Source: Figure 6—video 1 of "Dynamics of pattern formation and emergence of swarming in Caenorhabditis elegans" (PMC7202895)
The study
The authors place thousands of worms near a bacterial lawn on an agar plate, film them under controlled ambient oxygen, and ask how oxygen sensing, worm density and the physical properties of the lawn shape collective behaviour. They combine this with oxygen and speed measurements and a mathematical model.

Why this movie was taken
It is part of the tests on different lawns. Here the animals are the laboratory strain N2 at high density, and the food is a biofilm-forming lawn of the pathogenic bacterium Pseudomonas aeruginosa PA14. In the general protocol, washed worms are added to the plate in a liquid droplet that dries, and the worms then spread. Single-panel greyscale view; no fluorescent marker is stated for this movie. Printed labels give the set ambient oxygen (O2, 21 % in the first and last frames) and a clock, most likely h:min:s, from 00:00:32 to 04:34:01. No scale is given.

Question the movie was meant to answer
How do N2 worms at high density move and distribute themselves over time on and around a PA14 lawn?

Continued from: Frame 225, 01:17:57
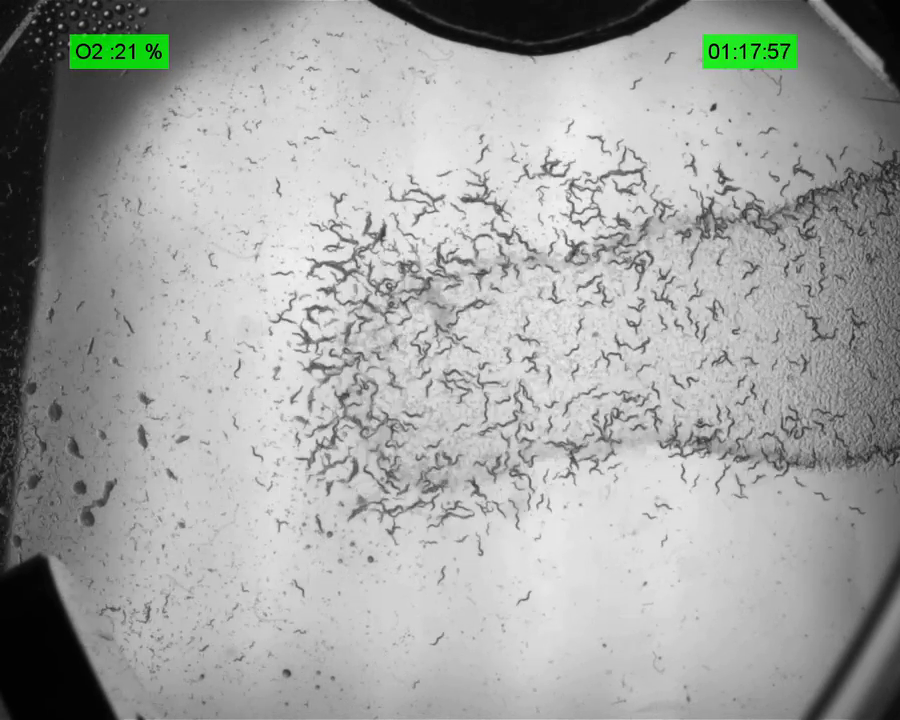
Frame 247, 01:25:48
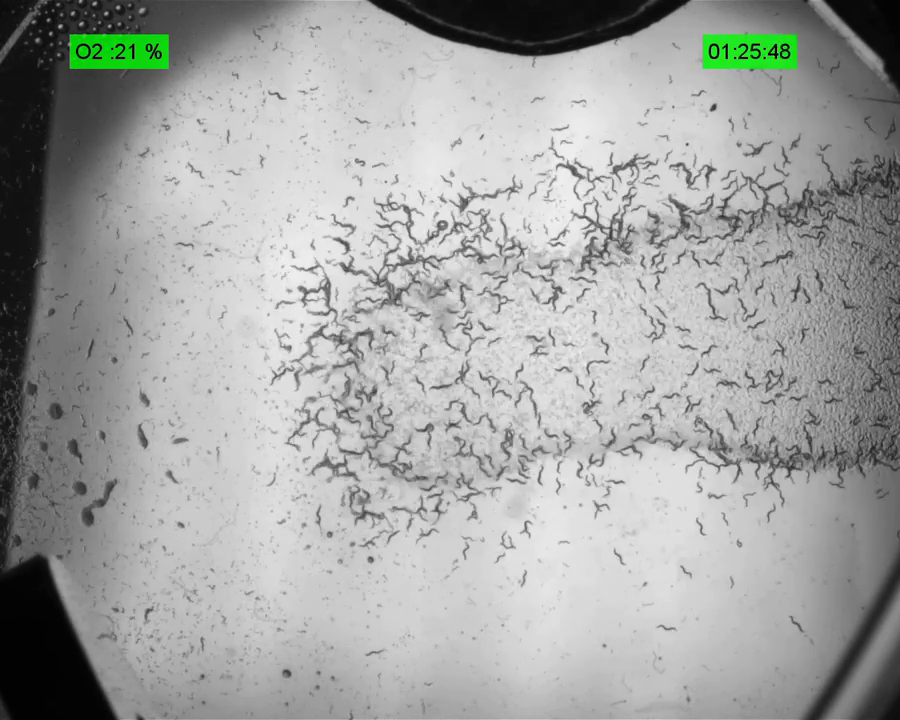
The N2 crowd is moving its centre of occupancy along the lawn, with more worms beside and over the deeper PA14 and fewer at the near end. From about 1:21, singles become more numerous in the deeper lawn, and by 1:25:48 the loose halo outside the busier rim reaches much further along it. The near end keeps a ring of worms, but its middle is open. This strengthens the slow-leakage picture, though the gain is now large enough that local depletion of food probably contributes: worms slow less on grazed bacteria and travel on. Spread by random turning alone remains possible.

Outside the food, worms bundle into a thick strand near the rim's corner by 1:22:19, which breaks up within two minutes, while a branched network joins the busier rim by 1:25:48. Such short lives again fit contact and water-film adhesion. Set oxygen is unchanged, and the continued entry into fresh lawn argues against general PA14 avoidance so far.

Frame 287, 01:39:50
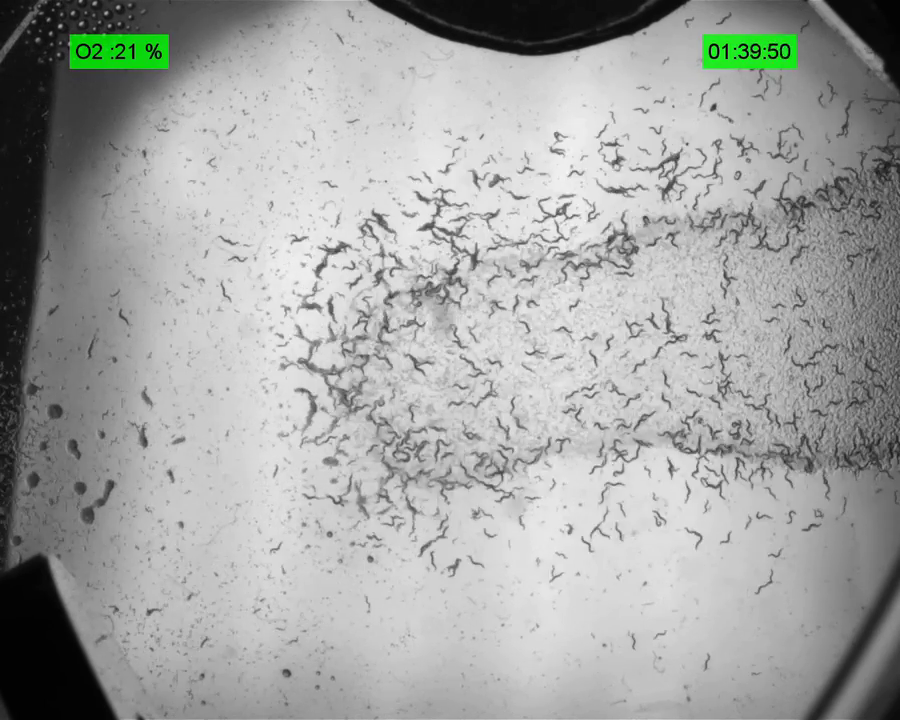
The N2 crowd has settled into a loose, nearly even spread over the PA14 lawn, and the shift toward deeper food has slowed. The interior is now dotted with well-separated singles, while the near end keeps its ring of worms around an emptier middle. Worms crawling and turning independently would even out in this way. Grazing could contribute, but the slowed shift gives local depletion no added support.

Contacts still form and dissolve within minutes. A band of touching worms spans part of the lawn's middle at 1:27:59 and is gone by 1:30:36, and the branched network outside the busier rim also breaks up. At 1:39:50, small knots sit at that rim's corner and by the dark patch.

From about 1:35, more singles are scattered outside both long rims, some well away from food. Longer exploratory trips would explain this, as would early PA14 aversion, but the lawn stays occupied, so sustained avoidance is not shown. Set oxygen is unchanged.

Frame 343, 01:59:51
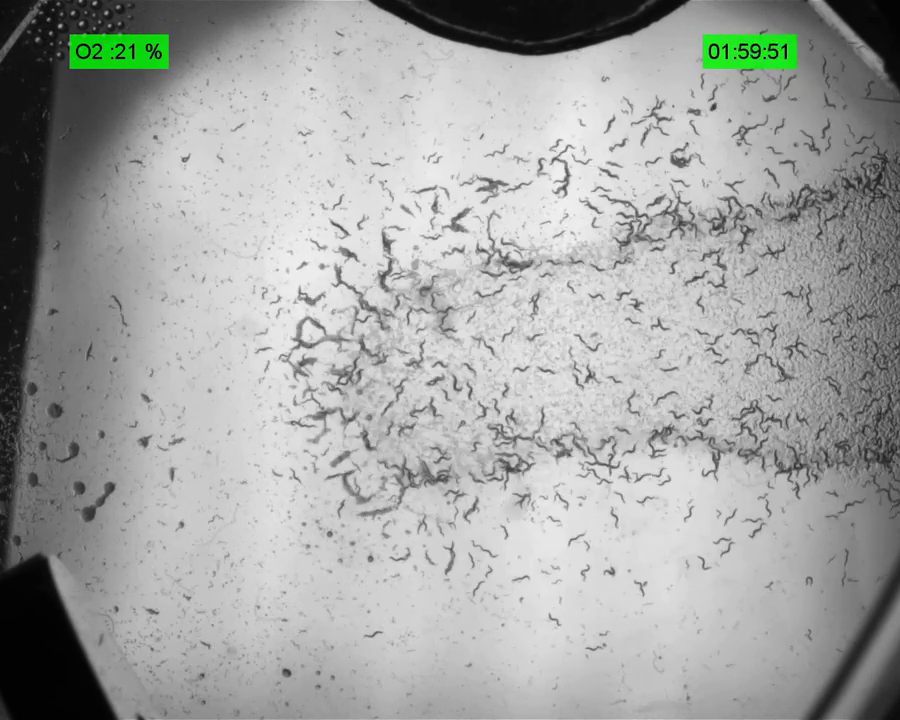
The N2 crowd has reached a near-steady state: worms stay spread over the PA14 lawn, gather along both long rims and keep exchanging with a halo outside. The interior remains dotted with mostly separate crawlers, a little sparser at 1:59:51 than around 1:43 to 1:46. The busier rim fills by 1:49, thins by 1:53 and is lined again by 1:56, so the margin probably slows passing worms without holding them. Thicker bacteria and turning at the food's edge could both contribute, as could lower local oxygen, which is unmeasured.

Outside that rim, worms form loops and branched strands from 1:49 to 1:56, and these give way to other contacts. The halo at the near end is starting to behave differently. A curved cord outside its corner toward the quieter rim is there at 1:49 and still in nearly the same place at 1:59:51. Worms probably keep joining and leaving it, so continuing weak adhesion now has at least one longer-lived site.

Singles remain scattered off food, but twenty minutes more has not produced a clear exodus. This favours exploratory excursions over growing PA14 avoidance, though learned avoidance can take longer to develop. Set oxygen is unchanged, and no large, stable aggregate forms on the lawn.

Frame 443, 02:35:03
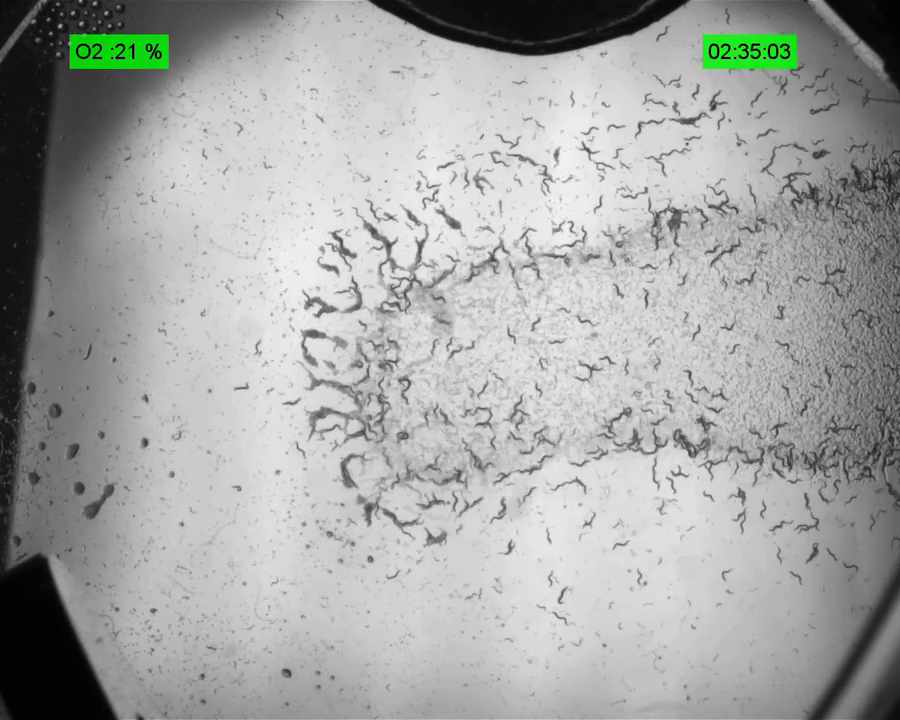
The N2 crowd is organising its halo at the near end into spaced, finger-like cords, many pointing outward from the lawn. Branches there at 1:59:51 become a clear radial array by about 2:11 to 2:17 and remain, with changing outlines, to 2:35:03. The curved cord at a corner of the near end, already there at 1:59:51, closes into a loop at times and stays in nearly the same place throughout. My emphasis on contacts lasting only minutes now needs qualifying: individual strands rearrange, but the pattern lasts for tens of minutes. Capillary attraction could align touching bodies, while traffic in and out along shared tracks or a food-odour gradient could set the radial direction. Oxygen-linked attraction is also possible: in the companion movie, *npr-1* worms on PA14 build a similar branching network outside the lawn after oxygen rises to 21 %. Local oxygen is unmeasured here.

On the PA14, worms stay almost entirely single and still line both long rims. The middle of the lawn thins from about 2:28, and by 2:35 worms there cover little more than half the area they covered at 1:40. This could be another swing, local grazing or growing aversion; sustained avoidance is not shown.

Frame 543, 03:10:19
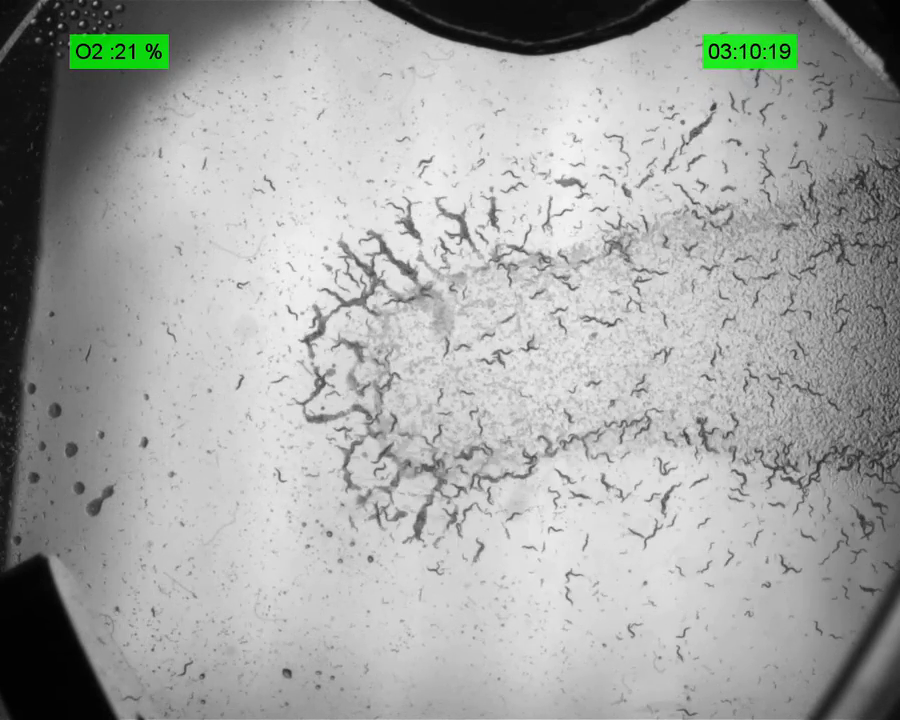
The N2 crowd is maintaining its cord array around the near end, and the pattern outlasts any single strand. Finger-like cords stay there throughout these 35 minutes, so the array has now lasted about an hour, and the corner cord longer. Individual cords fork, shift and merge. By 3:10 several are joined into a lattice around the near end, and short fingers reach further along one long rim. The corner loop distorts but re-forms in nearly the same place. Such persistence suggests that the agar itself may hold the pattern: worms probably press grooves, hold moisture and smear bacteria along their routes, guiding later arrivals, while capillary contact binds the bodies. Social or oxygen-linked attraction remains possible.

The food's edge is changing too. From about 2:50, part of the blurred near-end rim between those cords sharpens into a darker line and begins to creep inward, probably because worms graze and push biofilm there.

On the PA14, worms remain mostly single; a few touching chains at 3:03 are gone by 3:10. The interior stays dotted, so it is not abandoned, but its middle has not regained the density it had before about 2:28. Grazing or early avoidance could explain this, as could longer excursions or travel along the lawn out of view. Set oxygen is unchanged.

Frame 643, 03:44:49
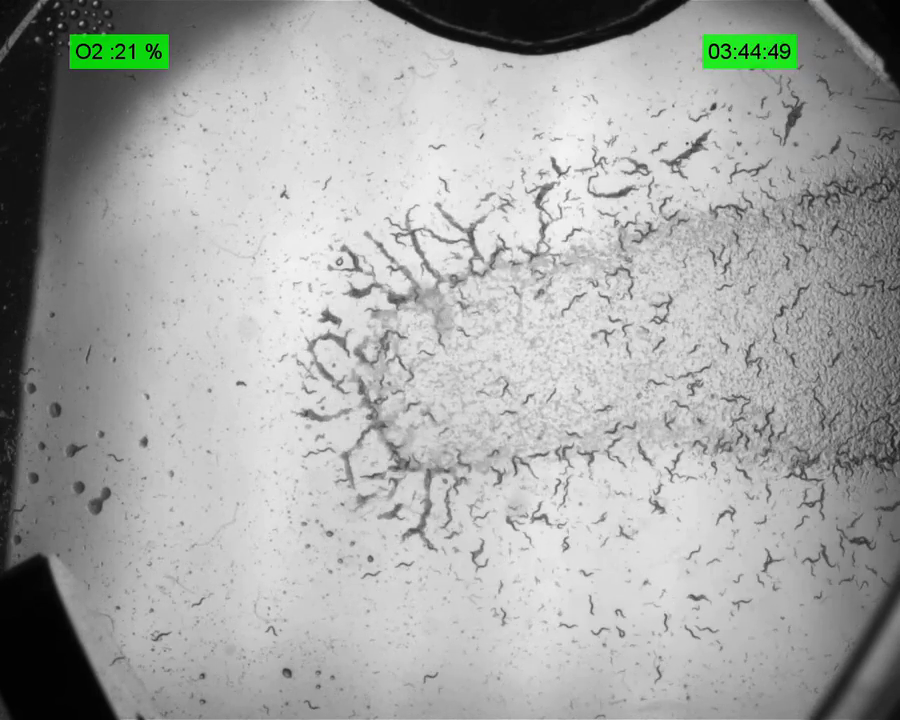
The N2 crowd is keeping its spoke-like cords around the near end, though the lattice joining them at 3:10 has broken up. By 3:28 to 3:33 the worms beside the dark patch form straighter, separate spokes, whose bases stay in much the same places to 3:44 as their tips fork and shift. Such fixed bases with changing branches strengthen the idea of reused, moist tracks in the agar, although grooves are not resolved. The corner loop opens into an angular frame, but one side of it keeps its place, so the route outlasts the loop.

The near-end edge of the food continues to creep inward, and by about 3:41 a dark, continuous line follows it around the corner toward the quieter rim. Worms probably pile up bacteria there while they feed along it.

Worms also bundle into compact or elongated clumps outside one long rim, detached from the food. Rim-connected tracks cannot explain these alone; capillary contact, or oxygen-linked or social attraction, probably contributes.

On the PA14, the near part thins again, while singles remain common deeper in and along the rims. Local grazing or early aversion could favour this, but worms still occupy the lawn, so general avoidance is not shown. Set oxygen is unchanged.

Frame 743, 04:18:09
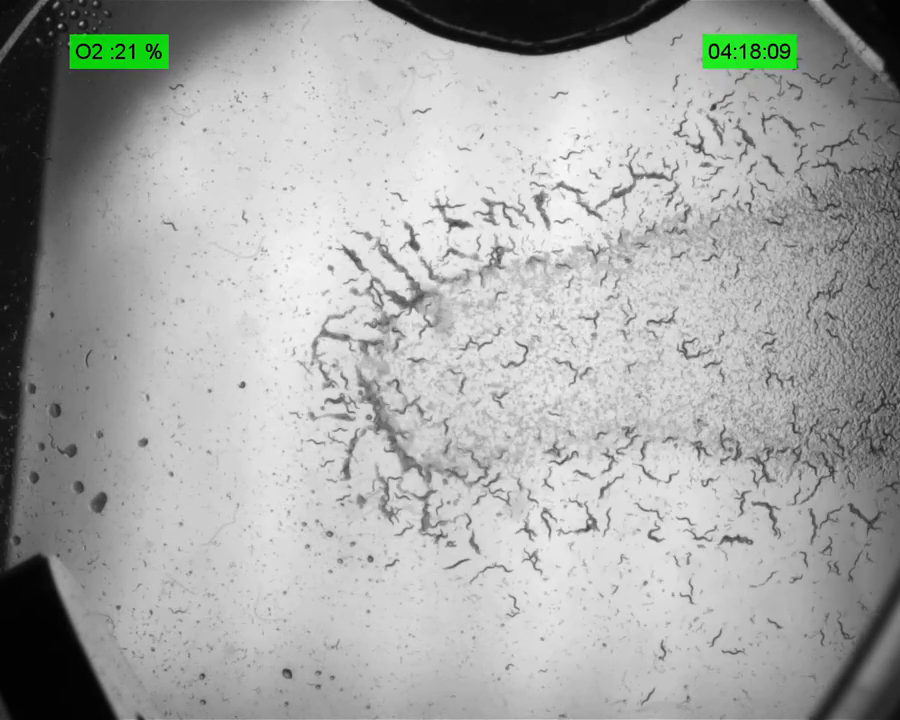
The N2 crowd is losing ground on the food while its halo holds roughly steady, so occupancy is now weighted toward the outside. PA14 is not abandoned, since singles still crawl throughout it, but the lawn's middle is sparser at 4:18 than at 3:44, and one long rim is less tightly lined. In other work, most wild-type worms come to stay off PA14 lawns over several hours (PMC6066330), so early aversion is more plausible than before. Local grazing or travel along the lawn out of view could also explain this, and individual exits cannot be traced.

The near-end edge of the food is now bounded by a thick dark band, which darkens markedly from about 3:48 and has crept inward since about 2:50 by somewhat less than a worm's length. Worms along it are probably grazing and pushing biofilm ahead of them, so the band is likely a mixture of packed worms and concentrated bacteria.

Beside the dark patch, worms keep two or three parallel spokes in nearly the same places throughout, which again fits reused tracks. Along one long rim, detached clumps become a branched network by 3:56, then short, outward-pointing cords by 4:11, and loosen by 4:18. Because these cords align without touching the lawn, a lawn-derived gradient may orient them, with capillary contact binding the bodies. Set oxygen is unchanged.

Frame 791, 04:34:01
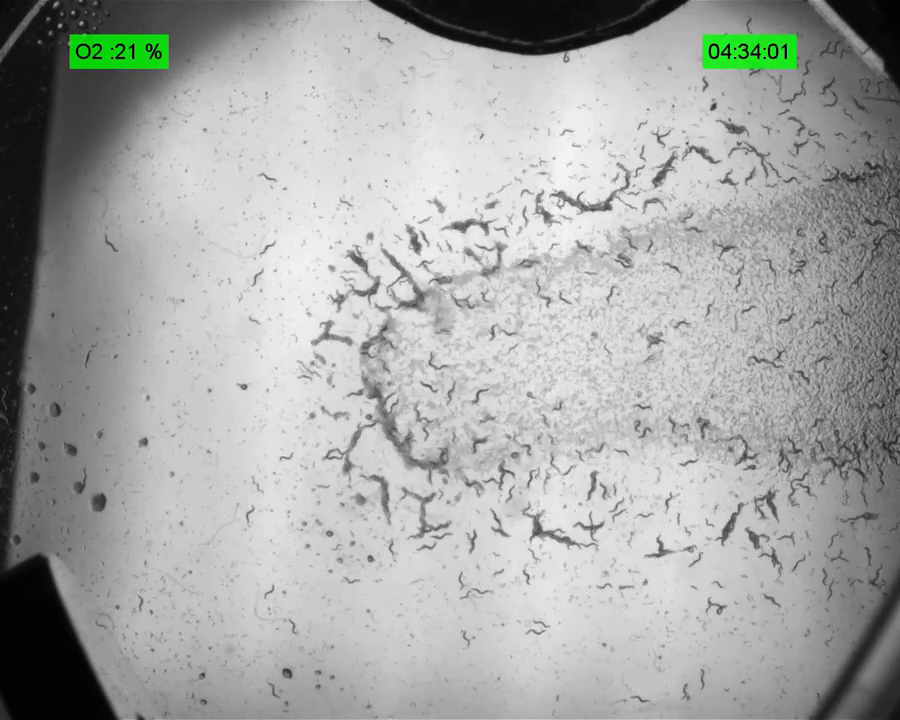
The N2 crowd ends the movie thinly scattered on the PA14 and clumped mostly outside it, with no sudden exodus and no large aggregate in the lawn's interior. The loss from the food is nevertheless sustained: the middle of the lawn now holds about a third of the worms it held near 1:15, and it has fallen stepwise since. Worms still crawl through the interior and line the deeper part of one long rim. Because the halo has not grown to match, worms leaving the food do not simply accumulate beside it; some may have moved along the lawn out of view or roamed away. Partial PA14 aversion and local grazing both remain possible.

Worms hold three parallel spokes beside the dark patch until about 4:28. By 4:34 one clear spoke remains and its neighbours have become a branched clump, so reused tracks probably guide the cords without fixing them. Outside both long rims, strands thicken and re-form, consistent with body contact and capillary adhesion. A chain crossing the near lawn at 4:28 is gone by 4:31.

The dark band at the near end stays continuous and now lies about a body length inside the original edge. Worms have probably cleared the biofilm beyond it and concentrated bacteria along it, though worms are packed there too. Set oxygen is 21 %, and local oxygen remains unmeasured.

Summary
N2 worms form a crowd through independent crawling, slowing and turning on food, and weak contact with neighbours. PA14 supplies food and odour in a biofilm matrix, and could lower local oxygen. The worms stay in their loading droplet until about 6 min, probably held by surface tension. They crawl out as it dries, gather at the near rim by 10:32 and enter by about 14 to 18 min. By 39 min most on the food are single, while those just outside link into a rearranging network.

From about 49 to 67 min parts of the near end empty and refill within minutes. The crowd then leaks deeper without a sharp front and is evenly spread by about 1:40. From about 1:50 to 2:11 the outer worms near the lawn's end build outward-pointing cords, individually changing but recurring at some of the same places for over two hours. From about 2:50 part of the near-end food edge condenses into a dark band, which creeps inward until it lies about a body length inside the original edge. Meanwhile the lawn's middle thins: by the end it holds about a third of the worms it held at 1:15. Worms still crawl there at 4:34. Grazing, travel out of view or PA14 avoidance could explain the loss.

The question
The movie answers this partly. It shows the distribution clearly: worms colonise from the near end (00:39:10), spread inward as mostly single bodies (01:11:49, 01:59:51), and end thinly scattered on PA14 beside a clumped halo (04:34:01). No large aggregate, sharp swarming front or sudden exodus appears on the lawn, despite high density and a set oxygen of 21 % throughout.

Other movies of the study sharpen this. In the typical N2 swarm (Video 1), worms form a dense body at the lawn's end by about 33 min and sweep along the food. On PA14, *npr-1* worms at 21 % oxygen form a branching network outside the lawn and a dense ring at its edge, with smaller clumps inside; at 1 % they stay dispersed. On a *Bacillus subtilis* biofilm (Video 10), N2 pack along the lawn's edge and open holes in it. So a biofilm does not by itself stop N2 from accumulating, and oxygen can drive clumping outside PA14, at least in *npr-1* worms.

Movement is less clear, because individuals, speeds and exchange across the rim cannot be followed, and the lawn continues out of view. The cause is not shown either. Local oxygen and bacterial density are unmeasured, and N2 were not shown on PA14 at lower oxygen or on a matrix-deficient lawn.

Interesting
1. Worms clump off the food but stay mostly single on it. From 32 to 52 min about 70 % of worm area in the halo, but under 20 % inside, lies in multi-worm clumps. Capillary films and oxygen-linked attraction may act outside, while biofilm may weaken contact or hold bacteria in place. The pattern is clear; the cause is uncertain. Lower ambient oxygen during the movie, vary agar moisture, compare matrix-deficient PA14, and test *gcy-35* mutants.

2. Worms rebuild outward-pointing cords beside the lawn, and one corner cord keeps its place from about 1:50 to beyond 4:00. Moist grooves, smeared bacteria or a lawn-derived gradient could guide them. I am fairly sure of the persistence, but not of the guide. Image the agar surface, track fluorescent bacteria, or remove the worms and add new ones.

3. The lawn is remodelled from its near end: its surface roughens, and its edge retreats behind a dark band (from about 2:50). Worms may clear biofilm outside the band and concentrate bacteria in it; the study's single-worm movie at a PA14 edge is described as showing such concentration. Confidence is moderate, since packed worms also darken the band, and growth could add to the roughening. Film a worm-free lawn in parallel and map fluorescent PA14.

